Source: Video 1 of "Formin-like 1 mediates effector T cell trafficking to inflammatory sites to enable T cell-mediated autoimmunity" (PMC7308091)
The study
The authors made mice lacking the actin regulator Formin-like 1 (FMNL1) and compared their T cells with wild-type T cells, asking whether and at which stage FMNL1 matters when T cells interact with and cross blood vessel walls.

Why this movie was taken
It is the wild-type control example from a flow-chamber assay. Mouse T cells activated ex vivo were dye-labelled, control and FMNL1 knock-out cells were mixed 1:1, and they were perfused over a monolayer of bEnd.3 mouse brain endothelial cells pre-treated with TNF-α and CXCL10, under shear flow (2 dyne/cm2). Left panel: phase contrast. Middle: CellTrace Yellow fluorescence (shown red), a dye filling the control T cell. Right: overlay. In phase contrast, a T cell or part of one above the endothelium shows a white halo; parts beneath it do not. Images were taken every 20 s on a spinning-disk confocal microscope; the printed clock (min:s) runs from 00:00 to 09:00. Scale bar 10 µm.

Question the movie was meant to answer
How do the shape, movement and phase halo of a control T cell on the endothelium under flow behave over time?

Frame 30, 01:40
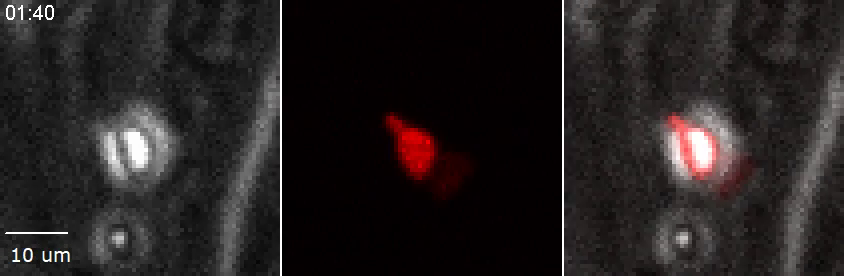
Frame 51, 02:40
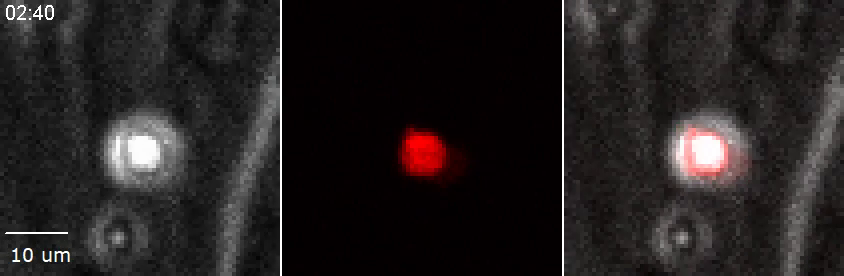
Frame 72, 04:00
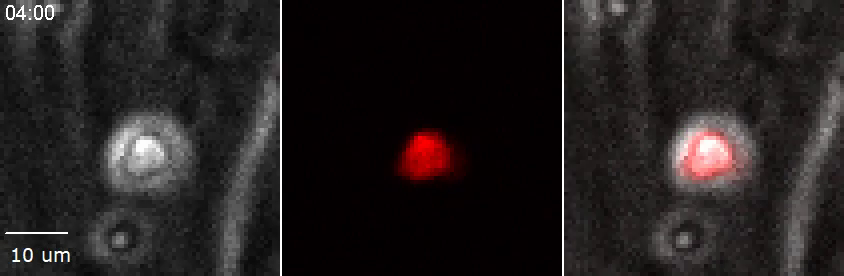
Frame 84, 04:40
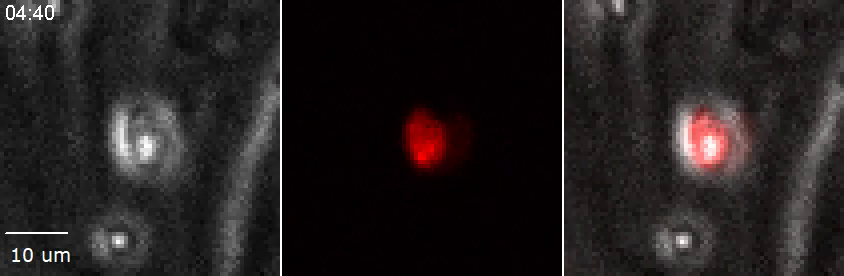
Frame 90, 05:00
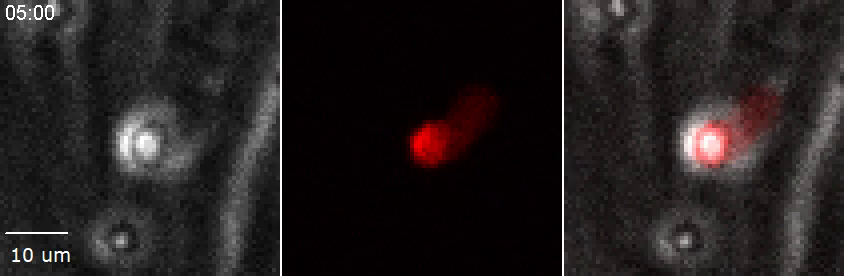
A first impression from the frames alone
Probes swing round by roughly a right angle, and the body backtracks just before the successful one. The lobes point onward along the original crawling path at 01:40-02:00, sideways at 03:20-04:40, and partly back toward where the cell came from at 05:00, with a small swing the other way at 03:40. Between 04:00 and 04:40 the body also shifted about 2-3 µm back, lengthened across the lobe's direction, and only then fired the long arm. Repeated pushing at one weak spot would not predict this. The inference is that the cell scans a sector of endothelium while anchored and breaches only after re-siting itself. Passive repositioning by flow or by a moving endothelial border is also possible.

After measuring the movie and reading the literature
T cell shifts sideways before crossing vessel wall
In one filmed mouse T cell, the part still above the vessel-wall cell layer slid about 2 micrometres sideways just before the cell sent its final arm underneath and crossed, but a fixed single opening would also fit, and one mutant cell that moved and redirected its arms in the same way never crossed.

The evidence is one wild-type cell with one sidestep and one crossing, in 28 true images. Two tests that the claim needs came out unfavourably. First, one unmoved opening cannot be excluded: 11-26 um2 lies under the cell in every image from the first clear lobe until most of the cell has crossed, and the point where its tail last sits was already just inside the body edge from 02:00 to 03:40. Second, the one mutant cell in Video 2 made five bouts of lobes, its body moving more than 2 um before three of the four later ones, and none led to crossing. Its mean angles were 153, 66, -175, -169 and -162 degrees, with arms reaching 6.6-13.8 um. Mutation is a confound, since this mutant fails mostly at passage of the nucleus (Fig 5E).

What is seen: the wild-type cell crawls down and right, stops, and from 01:40 shows a dim, halo-free lobe. Its mean direction goes from -35 degrees to +3 at 04:40 and +32 at 05:00. That is about 67 degrees, not a right angle. Before 04:20 it covers only 25 degrees and the footprints overlap 44-94%, so the early phase is repeated use of one patch, which the reader argued against. The lobe never clearly withdraws, so 'probes' may be one lobe.

The sidestep is real. Between 04:00 and 04:40 the body moves about 2-2.5 um up the image, in dye and halo alike, about three to four native pixels, and lengthens across the lobe direction. The visible endothelial border stays within one native pixel. The arm at 05:00 is mostly on new ground, 24% shared with earlier lobes. But it leaves at 81 degrees to the crawl heading, sideways rather than back.

What is untested: where the opening is, whether it is a junction, which way flow runs, and why the body moved. I prefer a single opening or short slit with a turning protrusion (about 45%) over crossing at a new opening (about 35%). That re-siting enables breach is not shown.

Fig 4A contains the sidestep without comment and puts its protrusion arrow at 04:40, leaving out the earlier lobes. By the paper's written criterion the first attempt could be dated to 01:40, giving 4 min 40 s instead of 1 min 40 s. Neutrophils moving along a junction, turning and exiting are already reported, as are many T-cell protrusions before crossing. What remains is a modest single-cell case.

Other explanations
1. The cell slid along an edge and crossed at a new opening. About 35%. For: body and halo translation; apparent root x 26-27 from 02:40 to 05:00 while y changes about 5 um. Against: root x was 24.1-25.7 at 01:40-02:20 and 26-28 at 05:00 by threshold; fixed-opening test; no visible junction.
2. Anchored cell scanning a sector with separate probes and breaching only after re-siting (the reader's model). About 10%. For: mean angle drifts mostly one way. Against: shared footprint, 25 deg spread, no full withdrawal; KO cell re-sites without crossing.
3. Passive push by flow or by a moving border. About 8%. Visible border still within a native pixel; flow direction unknown, and the cell had moved little for about 100 s beforehand.
4. Artefact. Under 2% for the body shift. Red saturates at 02:00-04:20, without effect on threshold outlines; repeated frames removed.

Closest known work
Nearest: PMC8437435 (opened), neutrophils on TNF-stimulated endothelium under flow: about half migrate laterally along the junction for >=20 s before crossing, and about 40% of these change direction, turn round and exit under the cell they crawled on. Same: sideways move, new heading, crossing. Differs: neutrophils, many cells, labelled junctions. Left as new here: at most, one T cell that keeps a lobe below the layer while its upper body moves.
PMC8121105 (opened): CD4 T cells under flow insert numerous protrusions into brain endothelium before the nucleus passes, read as site search; fixed samples, no time course.
PMC4657048 (opened): review; small (micron-scale) invadosome-like protrusions, about 20 s lifetimes, palpate the endothelium until one breaches; the lobe here is far larger (about 30-50 um2).
PMC3777879 (opened): myosin-IIA KO T cells make multiple long protrusions and fail to complete crossing; like Video 2 in kind.
PMC4150060: tried, not in the open collection.

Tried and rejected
Angle from all faint pixels around the body: contaminated by the optical rim; replaced by reach per direction. Registration on the ring-shaped particle or left crop: jumps of about 0.6 um (one native pixel) or failure when the cell enters the crop. First KO threshold too high; repeated lower. Junction through the lobe root: no clear edge, and the 66 deg streak value under the cell is contaminated by the crossed cell's own edges. My first preference, sliding along an edge to a new opening, was lowered from 55% to 35% after the fixed-opening test.

